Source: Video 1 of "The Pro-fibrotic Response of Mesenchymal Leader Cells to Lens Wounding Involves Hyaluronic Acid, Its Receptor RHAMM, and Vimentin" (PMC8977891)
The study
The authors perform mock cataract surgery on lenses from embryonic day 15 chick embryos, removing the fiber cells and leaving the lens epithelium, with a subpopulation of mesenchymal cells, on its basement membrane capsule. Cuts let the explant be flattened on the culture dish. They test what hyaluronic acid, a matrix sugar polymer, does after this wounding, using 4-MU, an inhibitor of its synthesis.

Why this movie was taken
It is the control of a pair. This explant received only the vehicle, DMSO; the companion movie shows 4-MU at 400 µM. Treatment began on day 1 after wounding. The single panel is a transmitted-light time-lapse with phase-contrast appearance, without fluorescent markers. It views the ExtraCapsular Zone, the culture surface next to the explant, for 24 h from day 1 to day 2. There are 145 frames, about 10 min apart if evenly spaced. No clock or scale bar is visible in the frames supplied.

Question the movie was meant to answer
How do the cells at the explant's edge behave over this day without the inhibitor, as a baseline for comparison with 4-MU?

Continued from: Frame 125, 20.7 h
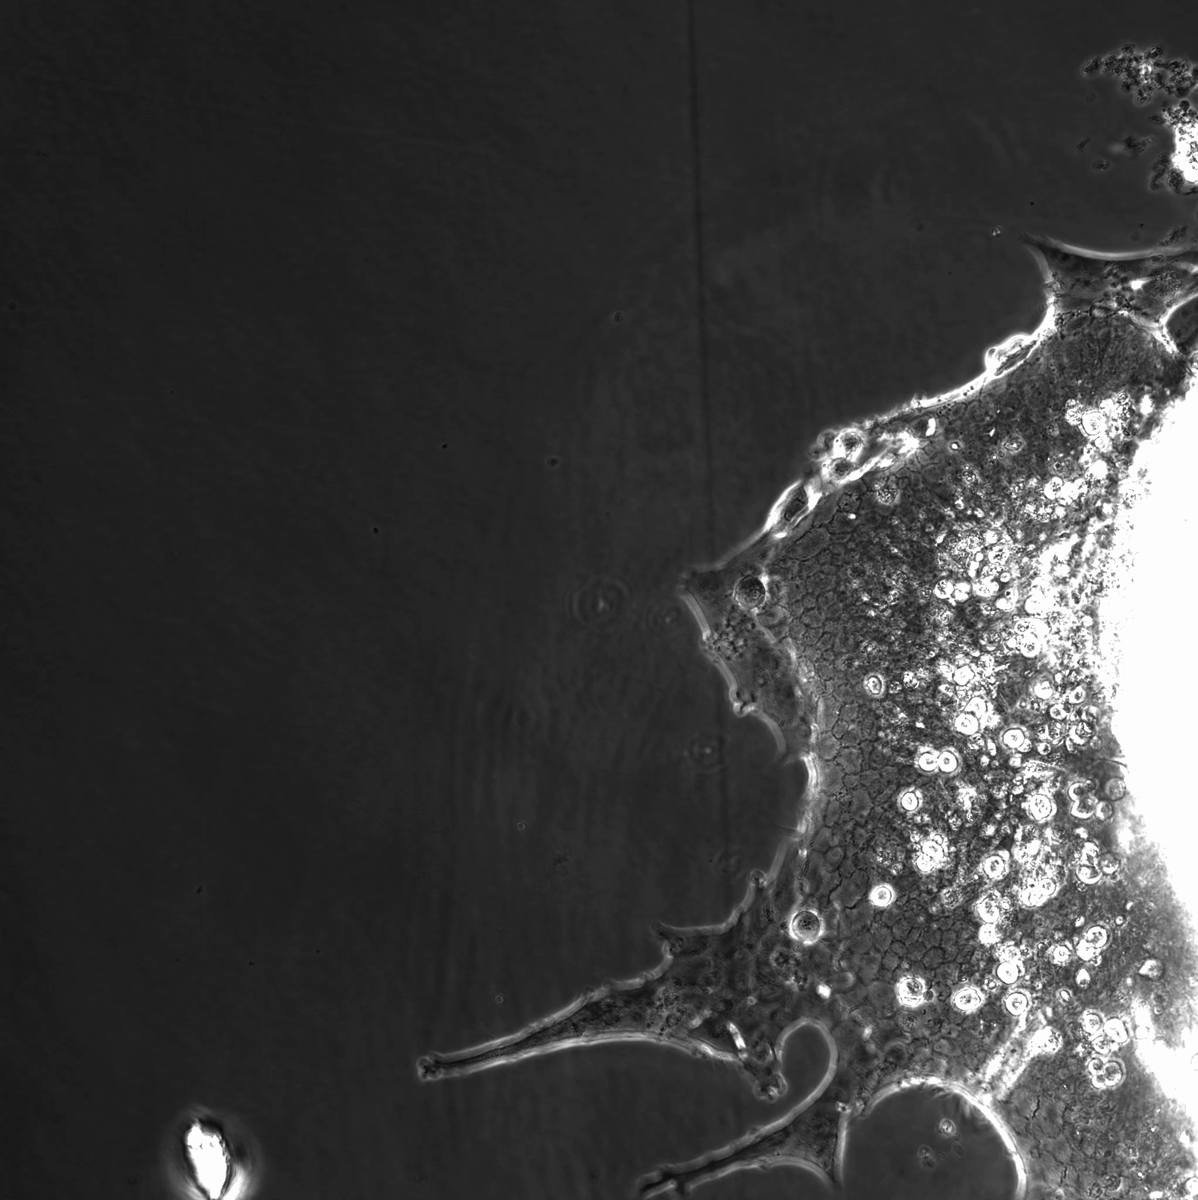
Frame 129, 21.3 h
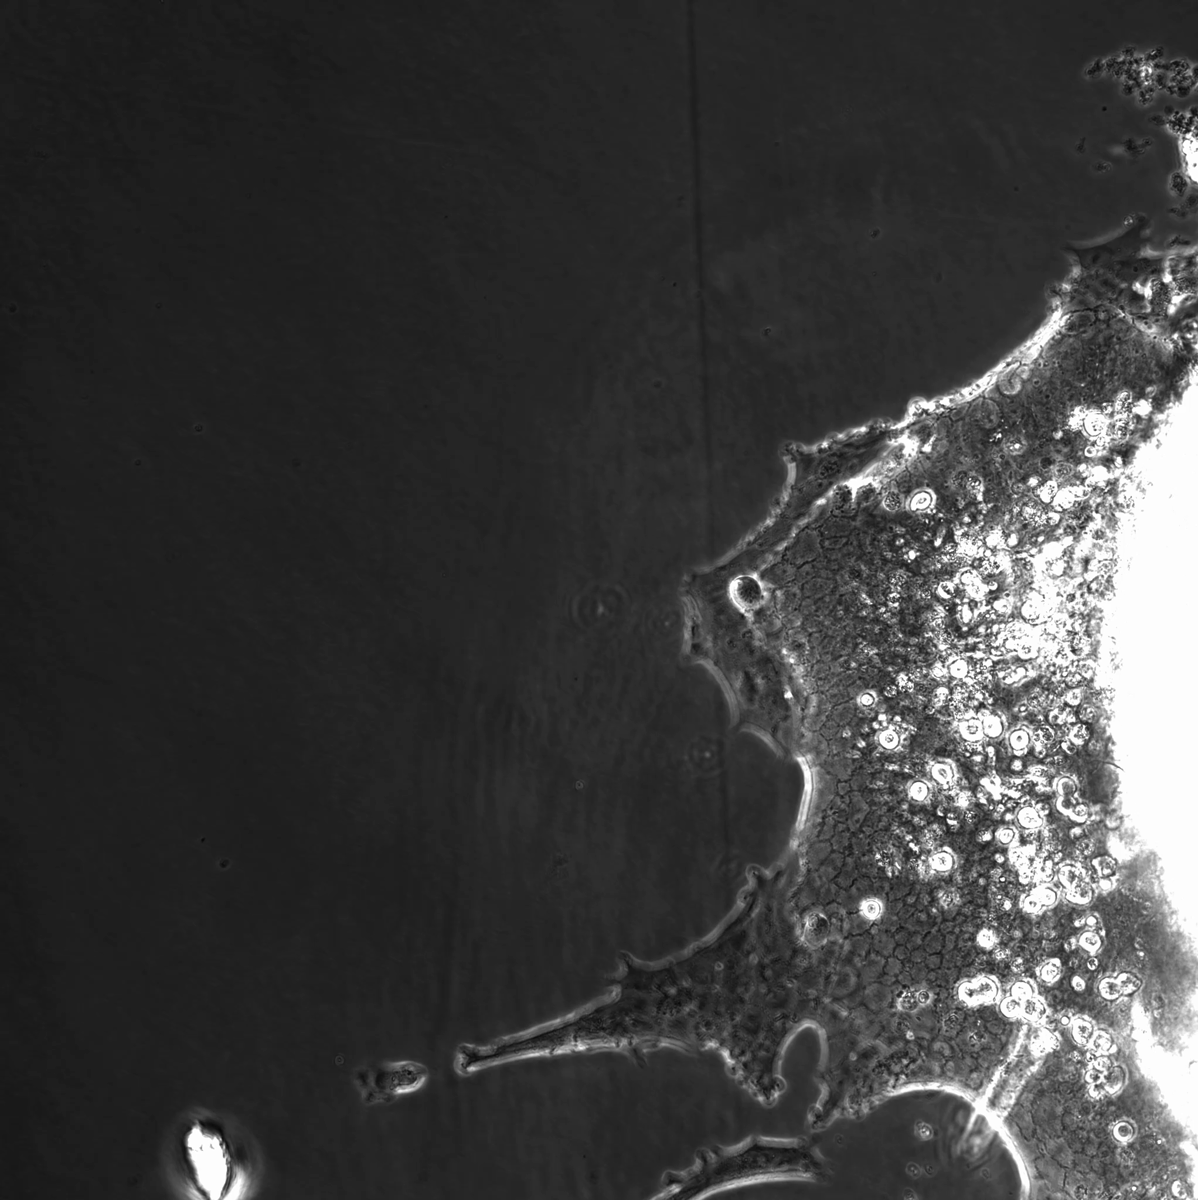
Pull from the edge cells now exceeds what the two lower projections can bear, and both break. The long strand speeds up through 21.2 h, then snaps by 21.3 h: its outermost cell or cells remain as an island while the strand recoils to a blunt tip. The island's adhesion to the dish therefore outlasted its link to the followers. The lower anchor's base also parts from the sheet by 21.2 h, joining the two bays, though any connection outside the view is unknown. Leaders can thus separate by rupture, with no sign that they first lost their epithelial character.

The outer bulge's upper corner, which I treated as failing, recovers: its rounded cells flatten and the openings behind them shrink by 21.2 h, then a fresh point spreads by 21.3 h. The uppermost process, in contrast, withdraws into ragged stubs.

One rounded cell at the strand's base becomes lobed and flattens, compatible with mitosis, while the bulge's rounded cell persists after brief blebbing. The cobblestone sheet stays cohesive.

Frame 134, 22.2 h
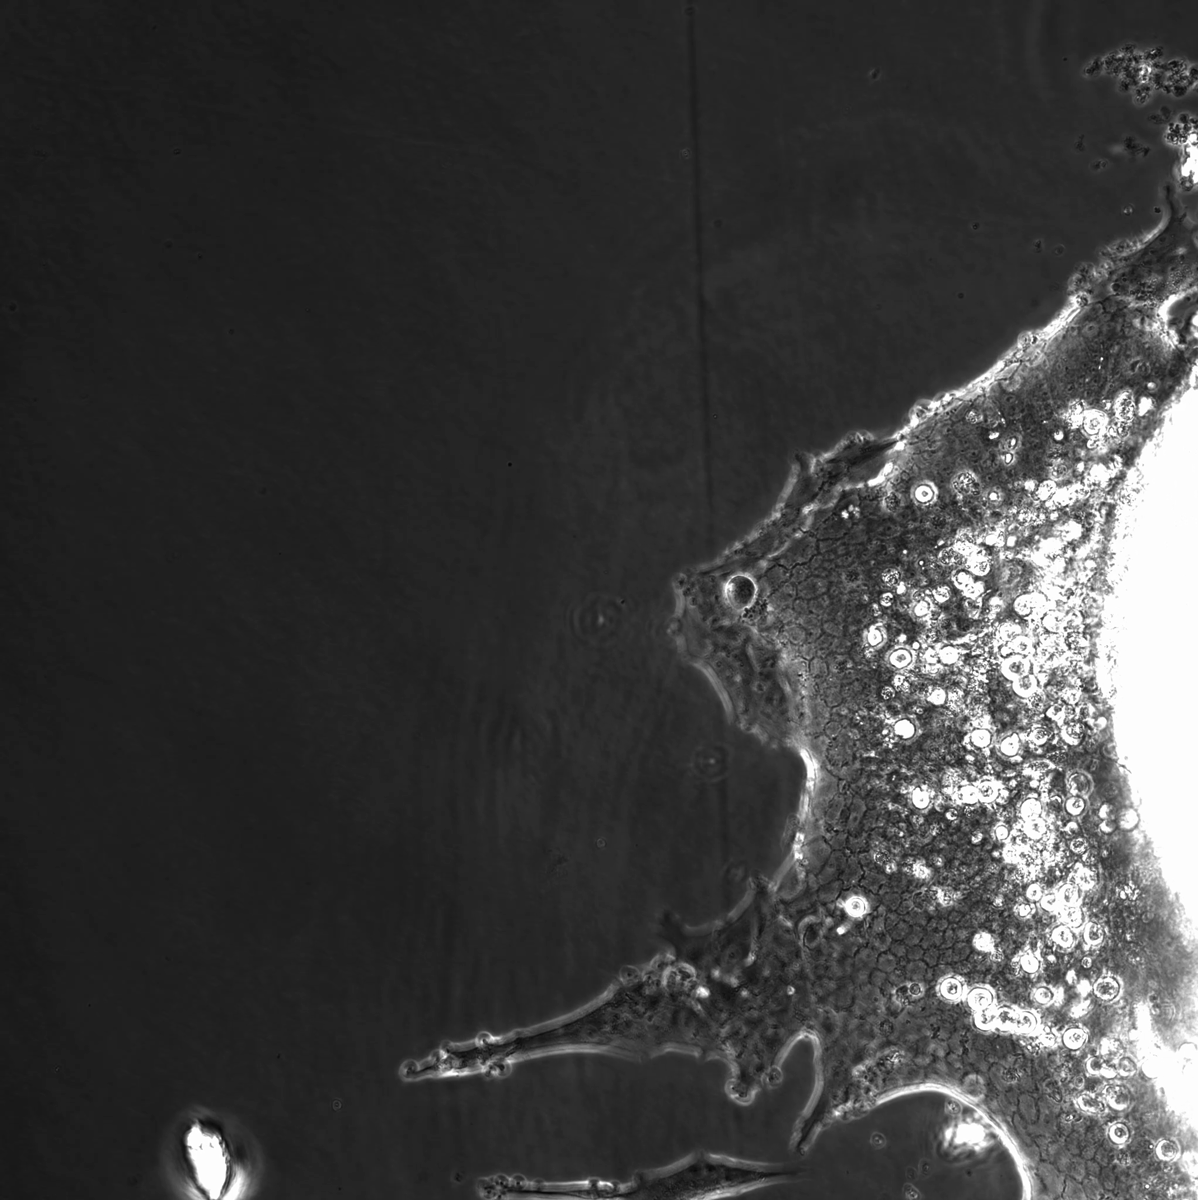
The break in the long strand proves temporary, so the leaders I described as separated are recaptured. The island stays detached through 21.7 h while the blunt strand tip barely moves, but by 21.8 h they form one continuous strand. Its tip then draws back by 22.0 h and gathers into knobbed bodies, as if the followers' contraction now pulls on the rejoined leaders. Regained contact probably restored adhesion, though no junction is resolved.

At the strand's base, bright granules appear at 21.7 h, merge into a branched streak at 21.8 h and then break up: a brief gap, or a contracted or dying cell.

The bright streak across the lower bay's rim vanishes by 21.5 h, leaving a refractile mass in the bay and intact cobblestone cells beneath. It was more likely an overlying strand that released than the strained junctions I proposed.

The lower anchor stretches into a thin, straight band while a pointed process from the sheet nearly reaches its inner end. The uppermost stubs also regrow into a narrow process.

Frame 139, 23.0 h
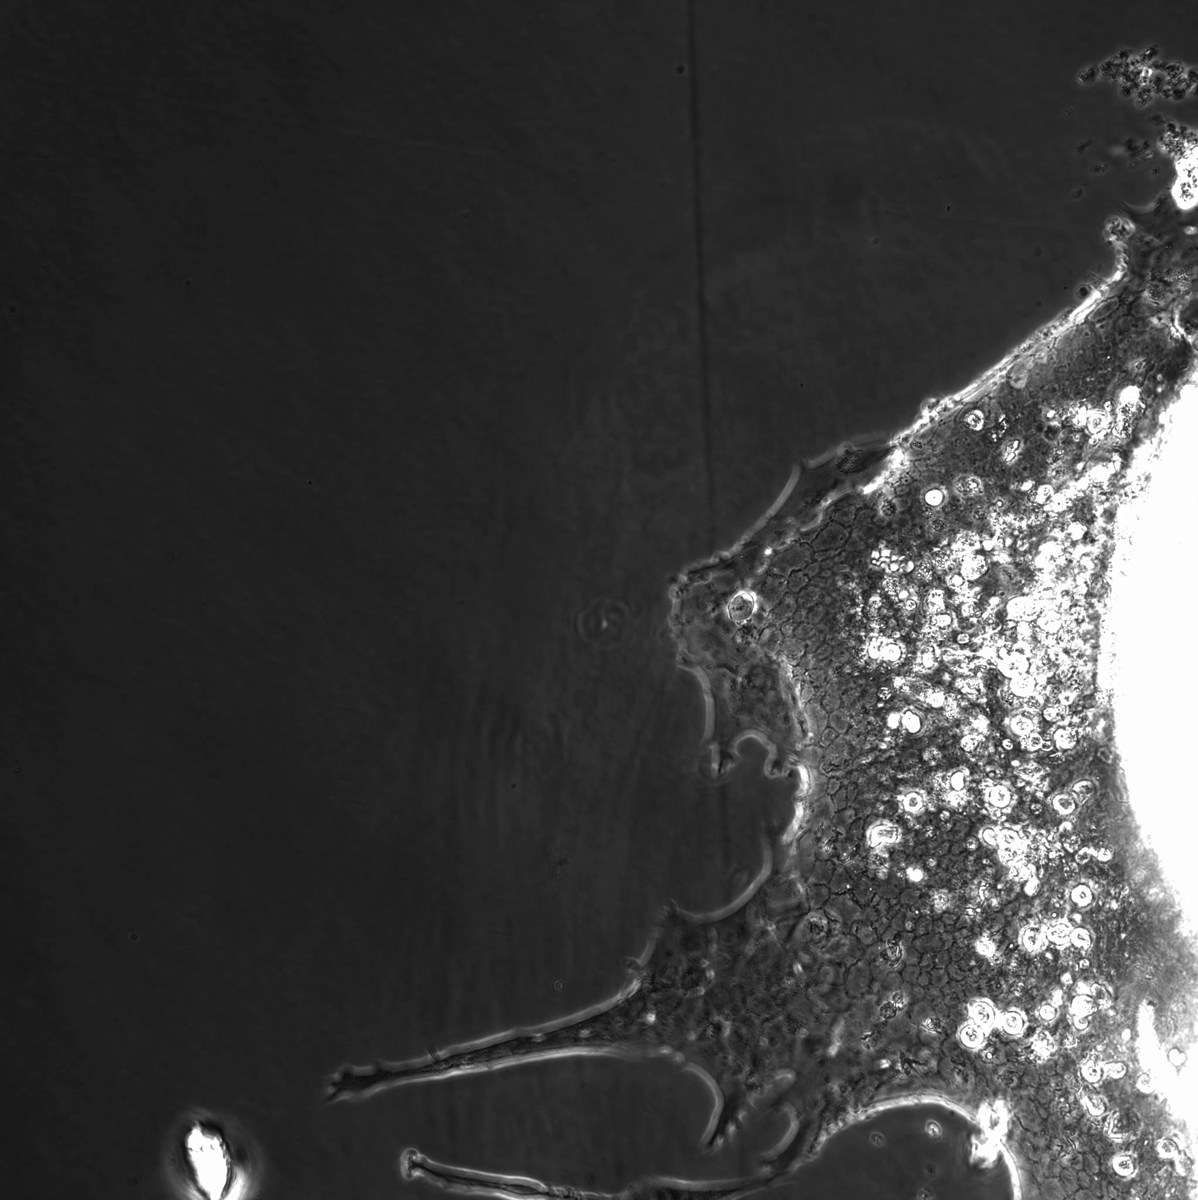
The edge cells have restored load-bearing links to both projections that broke, so the followers and their leaders move as one again. The process from the sheet meets the inner end of the lower anchor by about 22.5 h, and the anchor's outer tip then advances away from the explant. The rejoined long strand behaves similarly: its knobbed bodies flatten and its tip re-extends until about 22.7 h before slowing, so the pull-back I described was brief. Cells at its base flatten and narrow the gap beside the lower bay, which probably broadens support for both projections.

On the outer bulge, the lower corner extends a process into the large bay from 22.3 h, and by 23.0 h small arcs link it toward the rim, although closure is incomplete. The uppermost process swings outward and ends in a knob, while the margin beside it straightens as if tensioned by a new anchor. The bulge's rounded cell becomes granular without dividing visibly, and the cobblestone sheet remains cohesive.

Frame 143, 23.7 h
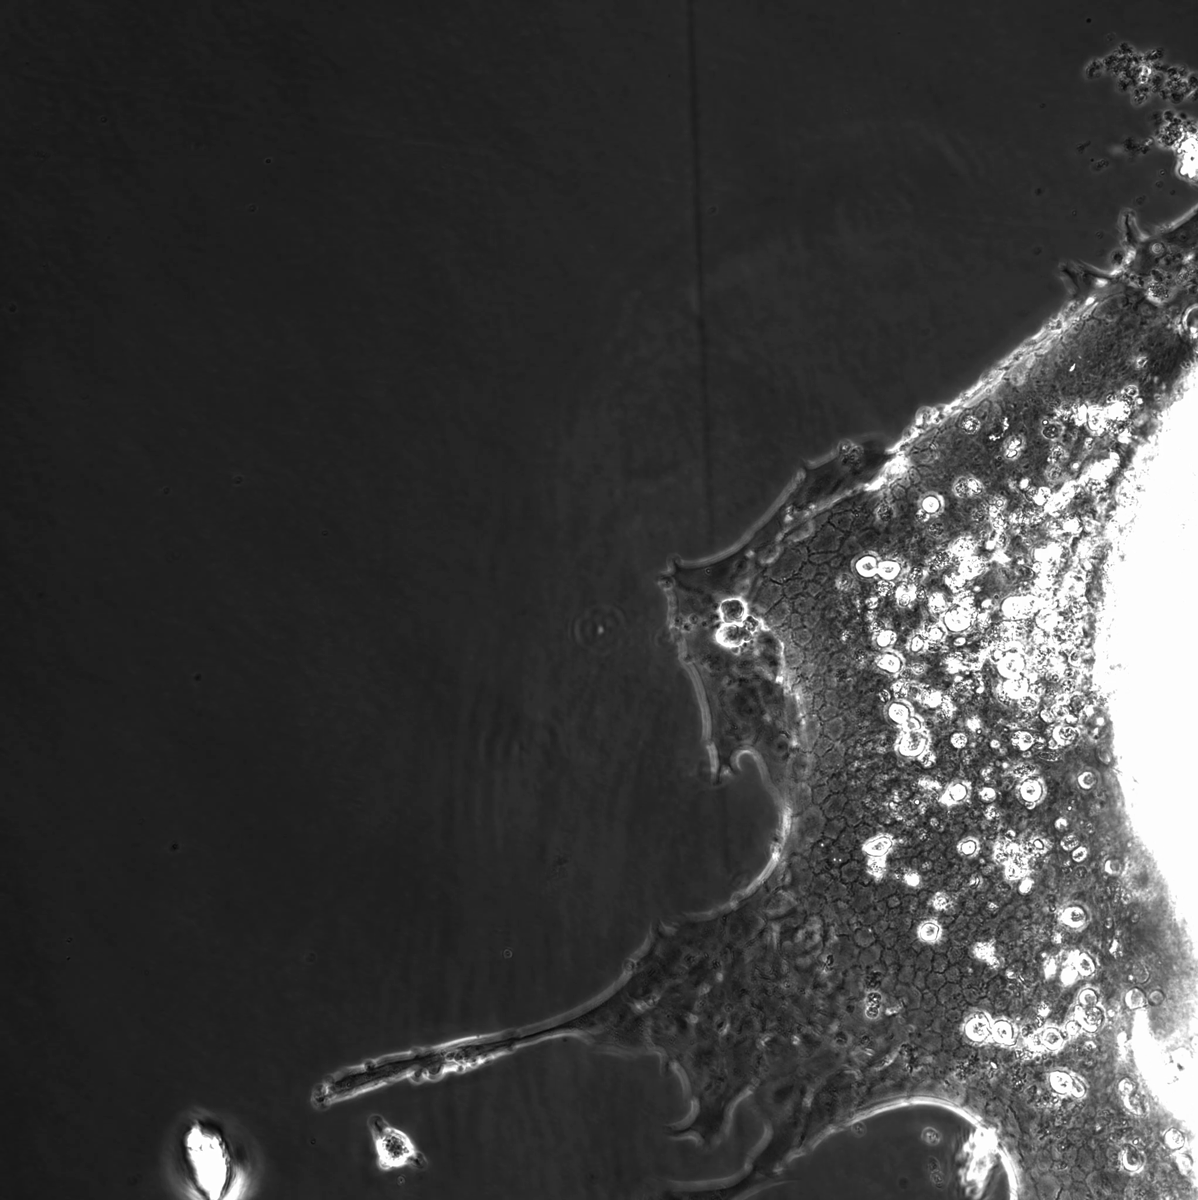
The lower projection breaks again, so the repair I described did not make a durable link. By 23.2 h its thin band is gone, the sheet side has recoiled to a stub, and the tip cell or cells form an island. That island rounds at 23.3 h, then extends several pointed processes by 23.7 h. It therefore seems alive and able to re-adhere, and it was separated by rupture under tension rather than visibly migrating away.

The long strand holds and creeps outward slightly. It narrows near its base while granular material gathers distally, perhaps because cells move toward the tip or traction stretches the neck.

On the outer bulge, small arcs smooth into one margin joining the lower corner to the large bay's rim, which spreads outward. The persistently rounded cell becomes granular, then appears as two bright bodies amid granules. Late division is possible, but prolonged rounding and blebbing also fit death. The uppermost knobbed process gives way to two ragged spurs, while the cobblestone followers stay cohesive.

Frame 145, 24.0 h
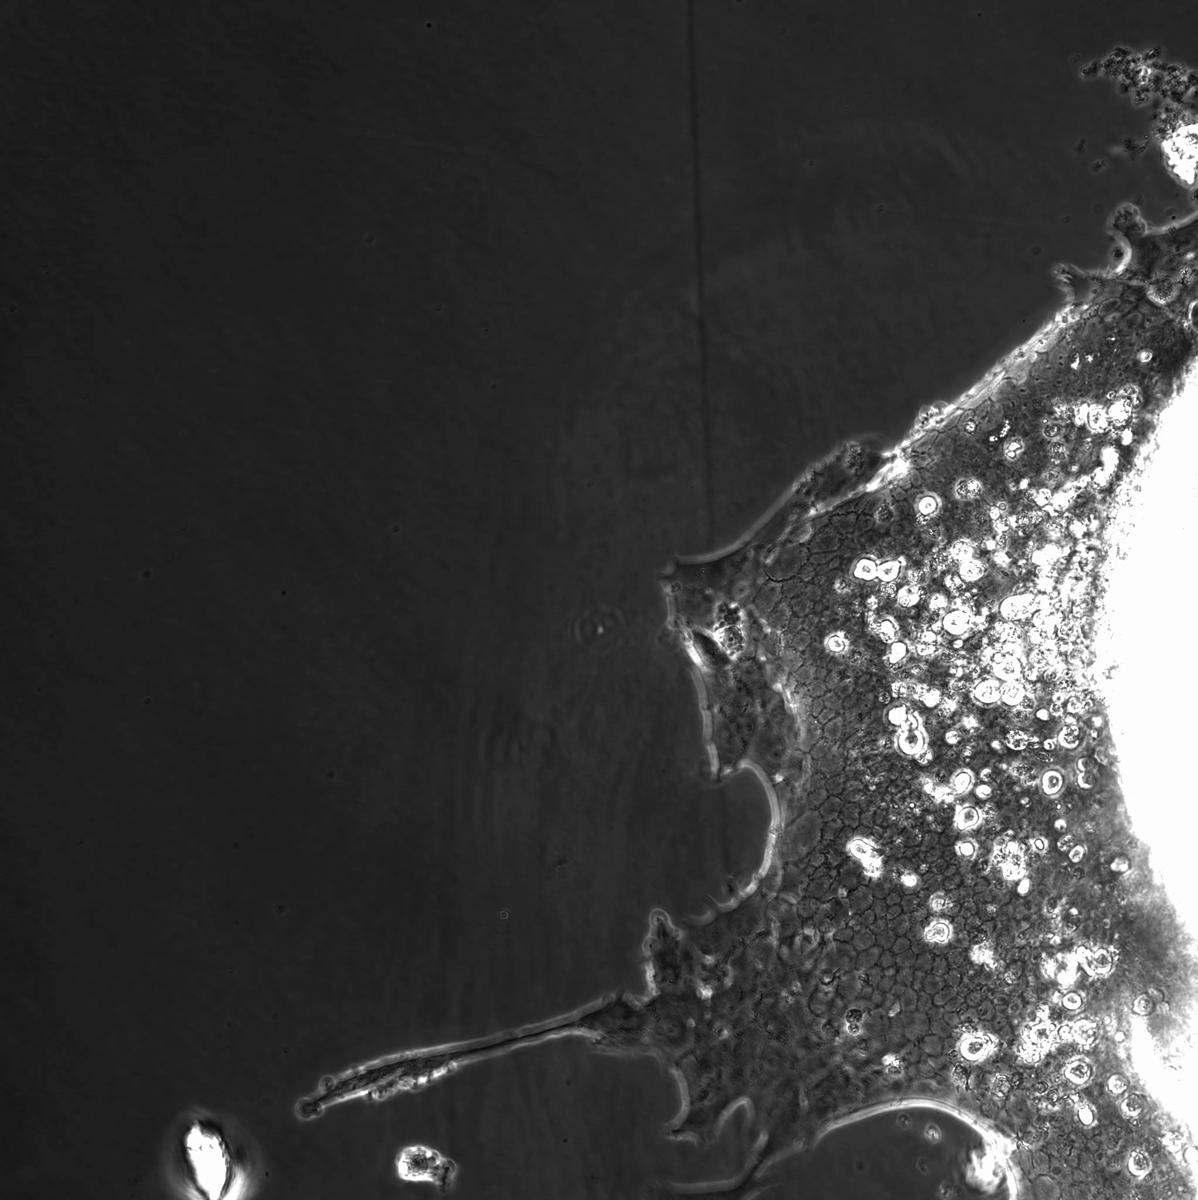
The edge cells end the day still trading anchors, and the support beside the long strand is partly lost. The corner between the large bay and the strand swells into a knob at 23.8 h; by 24.0 h it is a stubby, granular projection, and the arc that joined it to the strand has drawn in to a notch. Contracting cells probably pulled that margin off weak adhesions, yet the strand holds and its tip creeps outward.

The freed island loses its pointed processes, rounds by 23.8 h and becomes lobed as it shifts, so its re-adhesion was not stable. On the bulge, the two bright bodies become one blebbed, granular mass with a dark gap beside it, favouring death over late division. The large bay's rim smooths and advances, and a taut arc forms between the uppermost spurs.

Over the day, this uninhibited explant moves outward mainly as a cohesive cobblestone sheet led by tensioned projections; cells separate when links rupture, with no clear scattering.

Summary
Lens epithelial cells behave here as a cohesive sheet drawn onto the dish by a few adhesive projections, with taut, inward-curving margins between them suggesting contractile tension. At 0 h a narrow sheet borders the explant. Early protrusions collapse and regrow by 4 h, and neighbouring projections bridge and close a bay by about 5.8 h. From 7 to 12 h many anchors fail, while one strand lengthens and recruits or drags cells into its broad base. It retracts between 14 and 16 h and passes its earlier reach only after 19.5 h. Edge cells round and reappear as pairs, probably dividing, at about 8.3, 9.5, 12.2, 15.8, 18.8, 19.7 and 20.7 h, and the margin keeps remodelling around them. Late tension breaks weak links: the long strand snaps by 21.3 h and rejoins by 21.8 h, while the lower projection breaks by 21.2 h, reconnects by about 22.5 h and ruptures again by 23.2 h, freeing an island. At 24 h the followers still form a cobblestone sheet, and the visible area of explant plus sheet has roughly doubled, while the upper margin has gained little ground.

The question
Without the inhibitor, edge cells advance collectively but unevenly, repeatedly extending, losing and replacing anchors. The 0, 7.0 and 16.8 h frames show the spreading sheet and growing strand; 20.7 and 24.0 h show continued extension with an intact cobblestone field behind. Cells separate at visible ruptures around 21.3 and 23.2 h. Isolated cells at 12.2-14.5 h and from 16.2 h have unseen origins, so scattering cannot be excluded; a process from near where the second left the view joins the lower anchor by about 19 h. The movie answers the baseline question clearly in qualitative terms but only partly overall: it is one explant, without scale or markers for leader identity, and part of the edge leaves the view. In the companion 4-MU movie projections also form and collapse, but the visible area grows only by about a fifth and no long strand develops. This comparison of one explant each fits a need for hyaluronan synthesis in extension, without showing how it acts.

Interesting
First, leaders can reconnect after rupture, as at 21.3-21.8 h. Regained cell-cell adhesion could make the edge resilient. The rejoining is clear, but the mechanism is a guess; in this model followers are joined by N-cadherin junctions (PMC9658457), so N-cadherin and actin imaging, laser cutting and traction microscopy, with and without myosin or cadherin inhibition, would test it.

Second, probable divisions recur within load-bearing edges from about 8 h, and some coincide with shortened or lost anchors, as when the strand's tip jumps back at 16.0 h. Rounding may weaken traction locally. I am fairly confident of mitosis in the round-then-pair events, less so of the link to anchor loss. Live chromatin labelling with adhesion reporters, and a mitotic block, could test both.

Third, refractile rounded bodies become much more numerous over the sheet near the explant, mainly between about 13 and 21 h, after which their number levels off. They could be extruded or dying cells, rounded mesenchymal cells, dividing cells or settled material. The increase is clear, though focus may contribute; their identity is unknown. Confocal sections with nuclear, caspase, phospho-histone H3 and mesenchymal markers would separate these possibilities.

